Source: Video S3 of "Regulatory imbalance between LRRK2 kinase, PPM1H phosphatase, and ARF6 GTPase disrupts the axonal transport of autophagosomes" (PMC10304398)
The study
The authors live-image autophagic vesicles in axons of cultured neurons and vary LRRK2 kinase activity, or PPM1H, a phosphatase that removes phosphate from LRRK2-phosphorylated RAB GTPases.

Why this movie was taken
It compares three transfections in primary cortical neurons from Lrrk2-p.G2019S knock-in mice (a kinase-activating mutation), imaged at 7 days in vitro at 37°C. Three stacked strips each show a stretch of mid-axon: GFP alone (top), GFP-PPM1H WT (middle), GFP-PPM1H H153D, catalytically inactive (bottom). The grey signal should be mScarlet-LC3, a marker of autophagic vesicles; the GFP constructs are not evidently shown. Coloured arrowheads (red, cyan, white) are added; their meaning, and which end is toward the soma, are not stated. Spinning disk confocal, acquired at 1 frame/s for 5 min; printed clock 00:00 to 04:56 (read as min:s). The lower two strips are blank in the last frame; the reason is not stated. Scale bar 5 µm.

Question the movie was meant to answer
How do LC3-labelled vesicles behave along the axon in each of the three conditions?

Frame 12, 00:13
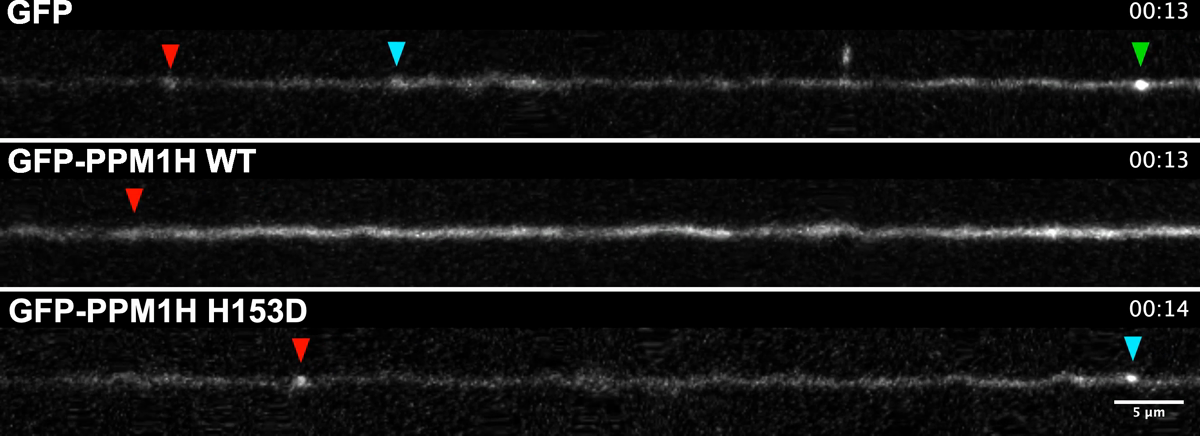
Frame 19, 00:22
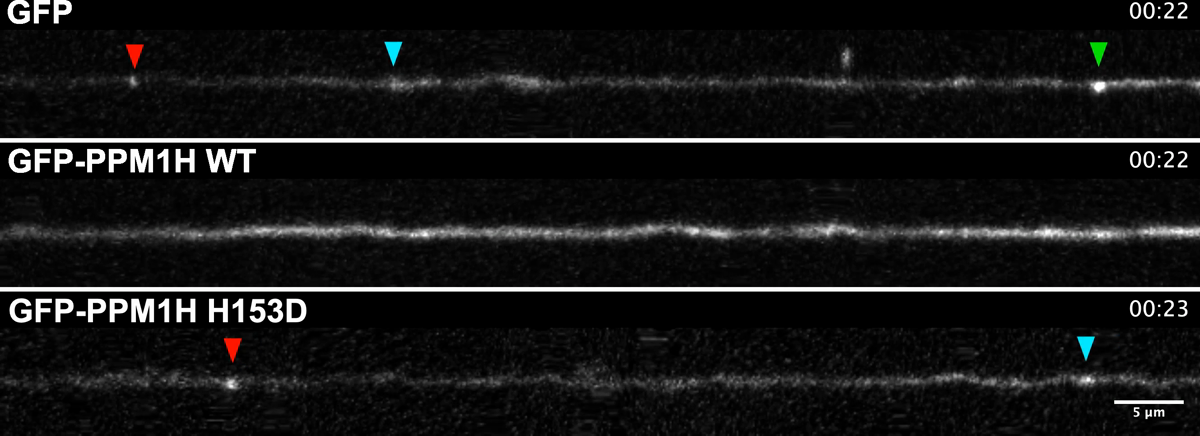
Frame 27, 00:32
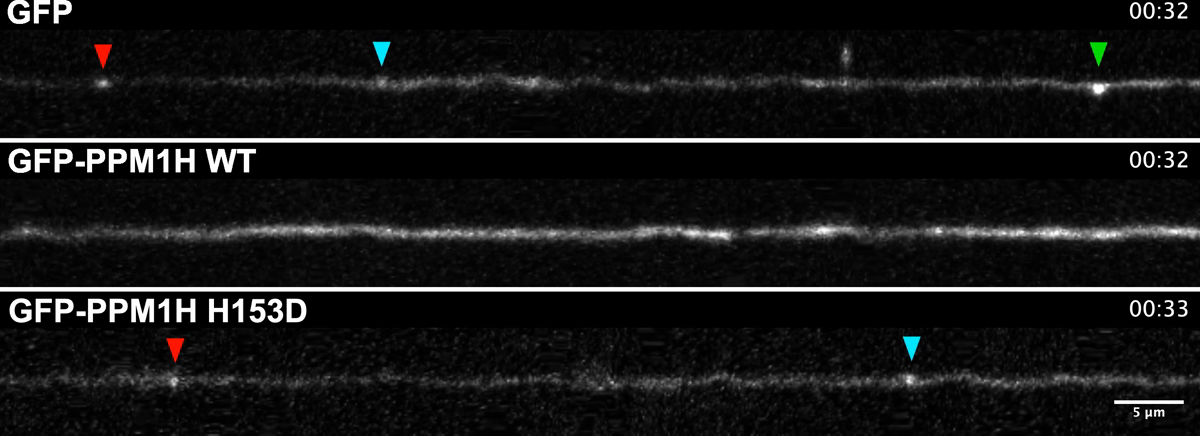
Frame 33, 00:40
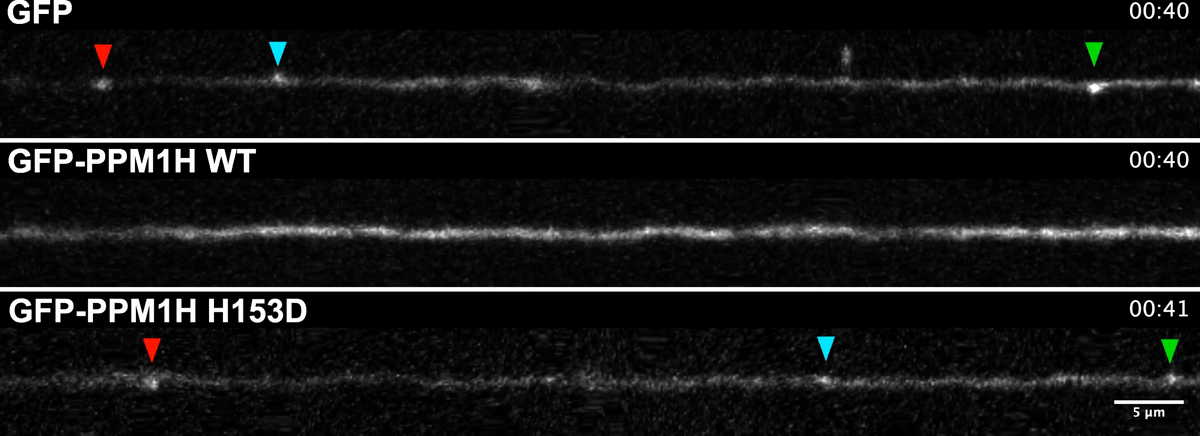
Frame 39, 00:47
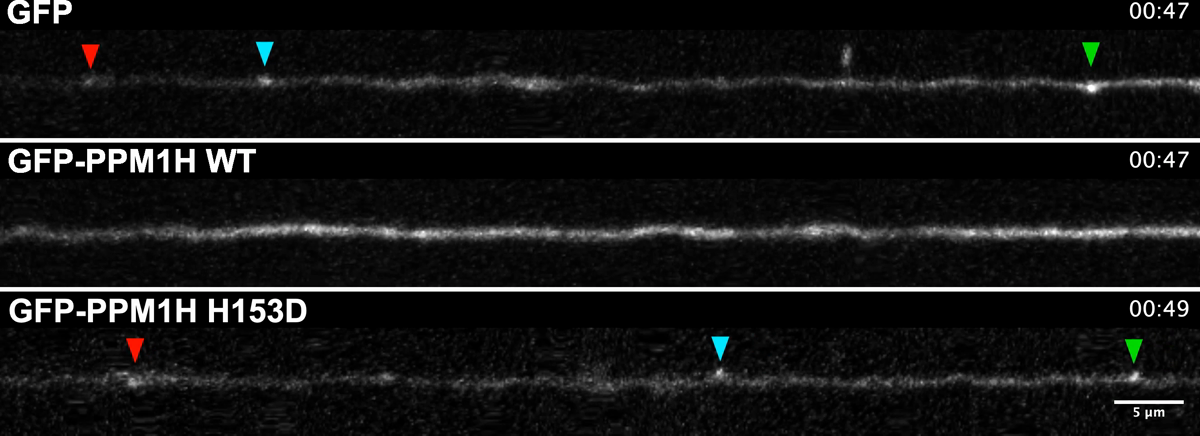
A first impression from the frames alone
Successive H153D vesicles stop at the same places minutes apart. The notes treat stalls as vesicle-specific, but comparing positions across time suggests fixed stop sites. The middle LC3 vesicle sits about 5 µm inside the entry end for some 8 s (00:14 to 00:22), and the next vesicle is held within about 1 µm of that point for over 2 min. The middle vesicle also halts briefly about 21 µm in (00:33 to 00:35), and the later one parks within about half a micrometre of that spot from about 03:30 to beyond 04:05. The first vesicle's opening 5 s hold and the middle vesicle's slow stretch near 01:54 to 02:01 also fall close together. If real, the axon supplies the stop (microtubule ends or gaps, en passant boutons, ER or actin patches), and LRRK2/PPM1H would set how long a vesicle is held there rather than create the stop. That would reconcile vesicle-by-vesicle release with a local cause. With many stops in one axon, some matches could be chance.

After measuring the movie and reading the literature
Different vesicles may slow at shared axon spots
In one Parkinson's-mutant mouse axon two vesicles waited at the same spot minutes apart, and a second axon shows a similar tendency, but vesicles also run straight through many stops and another axon shows no effect.

What could not be tested comes first. Nothing in this movie labels microtubules, synapses or other organelles, and each condition is a different axon. So neither the nature of a stop site nor the idea that LRRK2/PPM1H sets dwell rather than place can be checked. The outside axon with several stops, PPM1H knockout, shows no effect, although its crossing vesicles hardly pause.

What is seen: an autophagosome in the H153D axon waits about 9 s at 1126 px, and a later one is held about 2 min 15 s half a micrometre away. The other two coincidences are in the right places but weaker: a 3-frame hesitation where a later vesicle parks 33 frames, and a slow stretch near an earlier 5-frame hold. Both vesicles stay 4 or more frames in 2 of the 3. Drift is at most 0.14 µm.

Is this more than chance? Counting matched stops, no (p 0.15-1.0). Dwell profiles of the two later vesicles correlate only if the entry site is included. A graded test asks how long one vesicle lingers where another stopped. My first version used selected pairs and could count a coincidence twice, so I reran it with all pairs and one entry per location. H153D becomes marginal: 8-11 stops, mean rank 0.60-0.70, p 0.04-0.12. The GFP axon, from the same mutant neurons, holds: 8-15 stops, 0.66-0.80, p 0.0003-0.015. The other movies do not: 8-19 stops, 0.39-0.52, p 0.41-0.85. In the selected pairs the effect is highest at zero offset and near chance by 1-2 µm, which argues against a broad slow region.

The sites, if real, leak. With 6-frame stops, 3 of 8 H153D stop sites are crossed in about one frame. Fixed stops are therefore contradicted; a local bias in two axons is about as likely as not. Chance, tracking seeded by hand-placed arrowheads, and contact with unseen organelles remain.

The source paper plots pause number, duration and fraction, and Figure S3D shows kymographs matching these axons without marking shared positions; its explanation is motor tug-of-war. The kind of result is known: LC3 amphisomes stop at boutons, with a regulator changing dwell and not boutons visited (PMC6884526), synaptic vesicle precursors pause leakily at repeated positions taken as microtubule ends (PMC7873188), and NPY organelles pause at synapses (PMC9718525). What is left as new is a hint from two Lrrk2-G2019S axons. The authors' full kymograph set on Zenodo could decide it.

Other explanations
1. Chance overlap in an axon dense with stops (about 0.33). For: stop matching at chance; H153D alone p 0.04-0.12 after correction, red-cyan pair null, other movies null; tests post hoc. Against: GFP axon p 0.0003-0.015 and a peak at zero offset.
2. Tracking or display artefact (about 0.1). Spot tracks were seeded by arrowheads, and arrowheads are hand placed, so the two are not independent. Against: static background subtracted, drift at most 2 px in H153D, same direction of result with either track.
3. Contact with another organelle (about 0.07). For: in the R1441H mock kymograph one vesicle appears to join another (by eye); a faint unmarked spot sat about 1.3 µm from the H153D entry site early on. Against: at the entry and 21 µm sites the earlier marked vesicle had left before the next arrived. Unlabelled organelles cannot be excluded.
4. Vesicle-intrinsic dynein-kinesin tug-of-war, the source paper's model. It explains pause frequency but predicts no shared positions. It is compatible with a site bias and is effectively rival 1 if the overlap is chance.

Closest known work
PMC6884526 (opened, passages), nearest: retrograde LC3b/SIPA1L2 amphisomes in hippocampal axons preferentially stop at active boutons; RapGAP activity changes dwell time, not number of boutons visited. Same: LC3 carriers, local stop sites, a regulator acting on dwell. Differs: bouton label present, no LRRK2/PPM1H.
PMC7873188 (opened, passages): C. elegans synaptic vesicle precursors pause or traverse at the same kymograph positions, taken as microtubule ends. Same: leaky repeated sites. Differs: cargo, organism, many more vesicles per site.
PMC9718525 (opened, passages): NPY organelles in vivo pause 50% more than predicted within 0.5 µm of synapses. Same scale, different cargo.
PMC12312394 (opened, passages): LRRK2 axonal transport review; no shared pause sites in passages read.
PMC6669925 and PMC6823667 (abstract only): actin patches and dendritic lysosomes; crowding review.
PMC10304398: source paper, opened.
Left as new: only a hint that shared sites also operate in Lrrk2-G2019S axons (2 axons).

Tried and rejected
Matched-stop counts against uniform null: no significance. H153D red-cyan pair: p 0.24-0.53. H153D cyan-green without the entry site: p 0.13-0.28. PPM1H WT pairs: p 0.10-0.46. GFP cyan-green from arrowheads: profile p 0.05-0.25 and 4-frame dwell rank p 0.39. Static brightness as site marker: percentiles 5-86. Uniform-null ranks: other movies 0.40, H153D without entry 0.58. Selected-pair pooled p<0.006: replaced by the all-pairs, deduplicated test, which is weaker for H153D. Other movies: 0.39-0.52. The faint unmarked vesicle pausing near 330 px was not tracked well enough to count. Searches returned no report of shared pause sites in LRRK2 axons.

